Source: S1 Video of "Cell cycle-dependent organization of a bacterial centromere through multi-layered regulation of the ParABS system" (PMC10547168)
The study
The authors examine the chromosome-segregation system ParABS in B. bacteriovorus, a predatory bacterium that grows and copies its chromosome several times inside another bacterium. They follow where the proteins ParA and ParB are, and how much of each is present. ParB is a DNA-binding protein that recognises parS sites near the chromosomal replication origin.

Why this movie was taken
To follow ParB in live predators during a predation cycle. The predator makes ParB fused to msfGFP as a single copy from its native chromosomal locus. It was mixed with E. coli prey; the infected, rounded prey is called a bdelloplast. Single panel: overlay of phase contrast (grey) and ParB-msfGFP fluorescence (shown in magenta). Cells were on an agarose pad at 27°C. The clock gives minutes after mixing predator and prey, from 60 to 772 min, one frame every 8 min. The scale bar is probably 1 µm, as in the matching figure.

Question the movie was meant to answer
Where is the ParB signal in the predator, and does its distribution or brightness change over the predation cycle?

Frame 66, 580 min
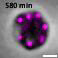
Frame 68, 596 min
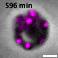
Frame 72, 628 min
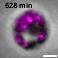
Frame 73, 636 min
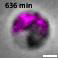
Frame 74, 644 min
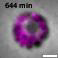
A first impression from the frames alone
All ParB clusters are lost within about 20 to 30 min around division, while total signal is kept. The frames show about eight clusters at 604 min, broad signal on one side with foci persisting elsewhere at 628 min, one distinct cluster left at 636 min, and mostly diffuse signal at 644 min. The notes record summed signal holding or rising, so this is redistribution rather than loss or bleaching. Origins were made one after another over about 300 min, yet their ParB disperses almost together, which suggests a cell-wide switch rather than a timer on each origin. Inference: end of replication, nucleoid compaction or a signal tied to division could evict ParB. Movement during exposure could mimic part of this, but a well-matched rod at 724 min is also diffuse.

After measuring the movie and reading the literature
ParB spots turn diffuse as predator divides
In the one predator filmed here, the bright ParB spots that mark its chromosome copies fade into a general glow over roughly half an hour around division, which the source paper already reports; that this is one cell-wide switch, with no protein lost, is not established.

Bdellovibrio copies its chromosome several times inside its prey, and each copied origin carries a ParB cluster. The first reader saw all clusters vanish around division with total signal kept, and proposed a cell-wide switch.

What could not be tested comes first. These files have no origin tag independent of ParB, no septum marker and no calibrated intensity, so the cause, the synchrony and the conservation of protein are open. Two of three bdelloplasts with a time course speak against conservation: in S3 Fig B mean signal drops by about half while foci are still visible (by eye), and in S3 Video the sum falls before the last foci go. Only this movie shows signal rising, 56k to 70k, while foci fade.

The focus loss itself is real. Strong foci fall from eight or nine at 604-612 min to one at 644 and none at 652, and the focal fraction from 0.25 to 0.12, eight standard deviations below the earlier baseline. The fraction is already low at 620 min (z -3.5), but focus counts at 620-628 are still in the earlier range, so the onset is uncertain by two frames.

Motion is the main rival. The predator starts to move at 636 min, and blur of 2-3 pixels or a 40-60 degree turn would remove foci as well. I therefore measured separate daughter rods. Four of five usable rods have a peak-to-mean ratio of 1.51-1.77, close to the predator before any focus (1.50-1.57) and below a single-focus predator (2.49-2.72), even after 3-pixel blur (2.01-2.18); the 724-min rod that the reader cited is equivocal at 2.00. With still images of free cells, over 90% of 1,075 without a focus, real disassembly is about 90% likely.

A single switch is about 25% likely. In this movie quadrants fade at slightly different times. In S3 Fig B foci persist at 643-659 min and one at 675, and in S3 Video strong foci go over 859-915 min.

The source paper reports the finding: the Fig 1C legend, for this movie, says foci disappear, and the Results describe foci becoming diffuse as ParB falls, adding that the two 'could not be easily distinguished'. Over-produced ParB stays diffuse in free cells, pointing to parS context. Nearest other work shows replication ending up to 21 min before septation and FtsZ foci vanishing together.

Verdict: true, already reported; the added claims are untested or unsupported.

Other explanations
1. Motion blur and overlapping daughters: about 8% as sole cause, likely contributor at 636-652 min. For: phase change between frames rises from 9-10 to 21-25 at 636-644 min, and blur of 2-3 px or 40-60 degree rotation of sharp frames removes strong foci. Phase detail also softens slightly (7.8-8.2 to 7.4, then 6.8). Against: later daughter rods, still images, focal fraction already low at 620-628 min. Frame-to-frame change is not movement within one exposure, so it cannot exclude blur.
2. Proteolysis taking ParB below the level for clusters: about 35% as a contributor. For: the paper's blots and curves. Against: display sum rises here (uncalibrated); diffuse even when over-produced.
3. Defocus as daughters stack: about 15% contributor, not separable.
4. Bleaching: under 3%, sum rises.
5. Display scaling or denoising: under 5% as cause of focus loss; weakens the claim of conserved total.

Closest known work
PMC10547168 (source, opened): same movie and same event. Left as new: only the per-frame timing, and a single-cell hint on order that its own S3 Fig B contradicts.
PMC10294633 (opened, passages): ParB, DnaN and FtsZ reporters in Bdellovibrio; FtsZ foci appear asynchronously but vanish within 5 min of each other in over 90% of filaments. Same staggered gain and joint loss, different protein; no ParB loss timing in the passages read.
PMC6606864 (opened, passages): replication ends up to 21 min before septation, DnaN diffuse shortly before it. Same timing, different protein.
PMC11318664 (opened, passages): review of the same regulation.
PMC4852455 (opened, passages): Streptomyces ParB binding weaker at the later sporulation time point; different organism, no live foci.
Reference 47 of the source (2021) was not found by search; the source says it already showed diffuse ParB in progeny.

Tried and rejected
Bleaching and saturation: rejected. Pure blur: simulated; copies 636-652 min but not the daughter rods. Onset at 620 from focus counts: rejected, within baseline. Automatic rod detection: failed, found one rod with edge signal (peak/mean 2.98), so rods were boxed by hand. 'Foci first, then level' in S3: not seen; sum falls from 54k at 859 min (perhaps an outlying frame; 42-46k nearby) to 29k at 883 while foci >40 remain until 907.

